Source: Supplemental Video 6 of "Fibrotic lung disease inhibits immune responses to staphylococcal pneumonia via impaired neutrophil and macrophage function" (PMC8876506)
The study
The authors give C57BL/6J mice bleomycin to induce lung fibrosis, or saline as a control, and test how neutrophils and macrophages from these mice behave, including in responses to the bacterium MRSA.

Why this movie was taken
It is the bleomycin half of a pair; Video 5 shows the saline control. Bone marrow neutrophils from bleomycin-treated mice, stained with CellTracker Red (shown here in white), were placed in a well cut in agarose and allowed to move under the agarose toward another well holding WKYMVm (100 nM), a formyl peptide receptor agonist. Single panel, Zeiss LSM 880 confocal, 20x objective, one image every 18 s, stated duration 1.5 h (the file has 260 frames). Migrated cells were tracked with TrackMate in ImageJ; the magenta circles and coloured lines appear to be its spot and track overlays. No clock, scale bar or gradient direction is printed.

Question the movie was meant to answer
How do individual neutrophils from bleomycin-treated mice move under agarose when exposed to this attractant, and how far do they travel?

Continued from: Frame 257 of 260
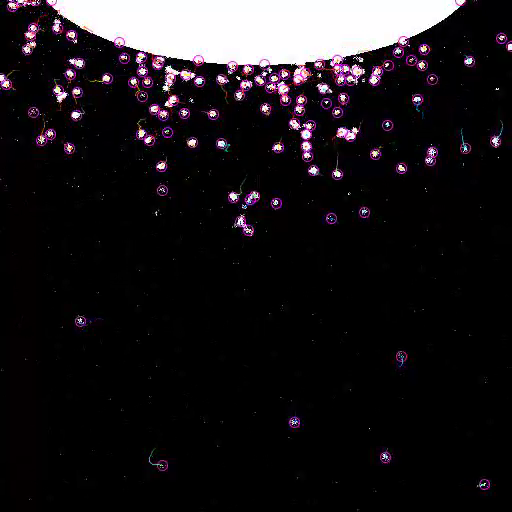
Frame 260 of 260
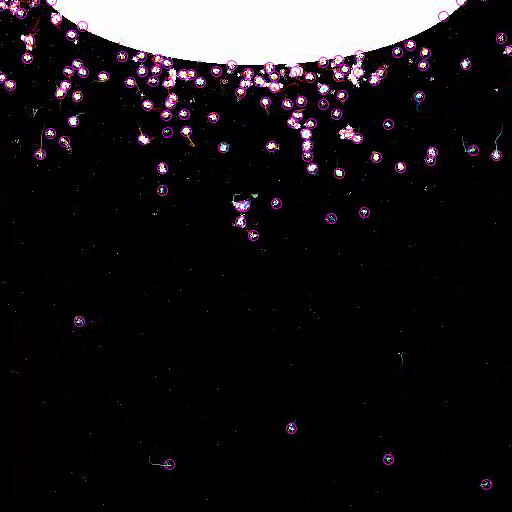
The recording ends with neutrophils still motile but steering individually. In under a minute, one of two neighbours running outward on a flank gains about a diameter, while the other turns sideways. Across the rim region, another runs as far outward as a nearby cell turns about one diameter wellward. At the front, the hooked runner keeps its sideways course; the others barely move. One dims until tracking loses it, probably a detection limit rather than death.

Beside the central cluster, the cell that had stayed put rejoins cells across the gap, so I dismissed mutual attraction too readily. LTB4 or chance re-encounter could explain it, and overlap obscures which partner moved. The cell that came clear of the bright member, probably the returning crawler, moves over half a diameter away from it, leaving that member in place.

Overall, a few neutrophils crawled deep into the gel, but most remain near the well. Unstable front placement on a weak WKYMVm gradient probably limits travel, together with slow crawling: in the saline companion, moving cells crawl about one and a half times as fast and, near the well, head outward far more consistently. One movie of each kind, with different crowding at the start, cannot by itself assign this to bleomycin.

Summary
To leave their well, neutrophils squeeze under the agarose and crawl. In other work, WKYMVm acts through Fpr1/Fpr2 to steer a Rac-driven front while myosin contracts the rear; none of these molecules was imaged here. At 0 min, most cells visible outside the well lay near its rim, and a sparse group was already farther out. For the first 15 min, only a minority crawled, in mixed directions. By about 36 min (frame 120), three leaders had entered empty gel, and outward courses briefly agreed. From about 45 min, leaders turned sideways or back while the rim kept supplying cells; clumps formed, advanced, retreated and split. By 57–67 min (frames 190–225), a handful of cells were deep in the gel, each steering for itself. At about 78 min (frame 260), six cells were far out, one barely detectable, and most remained near the well. Some cells never moved, although neighbours crawled past them.

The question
The movie answers this partly. Moving neutrophils typically crawl at about half a cell diameter per minute, with runs of one and, briefly, nearly two (frames 225–234), but pauses, sharp turns and reversals keep net progress well short of path length. The farthest cell lies about 15 diameters from the rim at the start and about 40 at the end (frames 1, 120, 190, 225, 260), a net front advance of roughly 0.3 diameters per minute. These are rough estimates in apparent cell diameters; without a scale bar, I cannot give micrometres. Near the rim, movers show almost no net outward bias; farther out, a modest one. The gradient is unmarked, but in the wider-field bleomycin companions many cells leave the front of the well (Video 2) and hardly any the back (Video 4), which supports chemotaxis. In the saline companion (Video 5), measured the same way, movers crawl about one and a half times as fast, are more often in motion, and near the well head outward clearly. Both slower crawling and weaker steering therefore probably limit travel here. This is one movie of each kind, and this one starts far more crowded, so it cannot prove a bleomycin effect. The file covers about 78 min, not 1.5 h.

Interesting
1. At least eight outer cells stay still from start to end beside active crawlers. They may be unresponsive, damaged or spilled at loading. In the saline movie, two of the five cells already outside at the start never move and a third barely does, so the immobility is not peculiar to bleomycin, and spillage gains weight. In other work only about 60% of normal mouse marrow neutrophils moved appreciably toward fMLP (PMC3115979). I am confident of the immobility, not its cause. A viability dye, plus Fpr1/Fpr2 and β2-integrin staining of still and moving cells, would separate these.

2. Close neighbours steer differently (frames 206–218), and one cell ran steadily sideways before turning outward. This suggests cell-intrinsic front placement on weak guidance; I am moderately sure. Imaging a fluorescent tracer of similar size to the peptide alongside a Rac or PI3K reporter, and comparing uniform with graded WKYMVm, would test it.

3. Clumps gather, move as units, reverse and split, while many paired contacts last only a minute or so, and one crawler leaves the still central cluster and returns to it twice (frames 166–234). LTB4 relay, which in other work sharpens direction more than speed (PMC8262914), β2-integrin adhesion or crowding could each contribute; I am unsure which. Blocking the LTB4 receptor BLT1 or β2 integrins, and lowering cell density, would distinguish them.

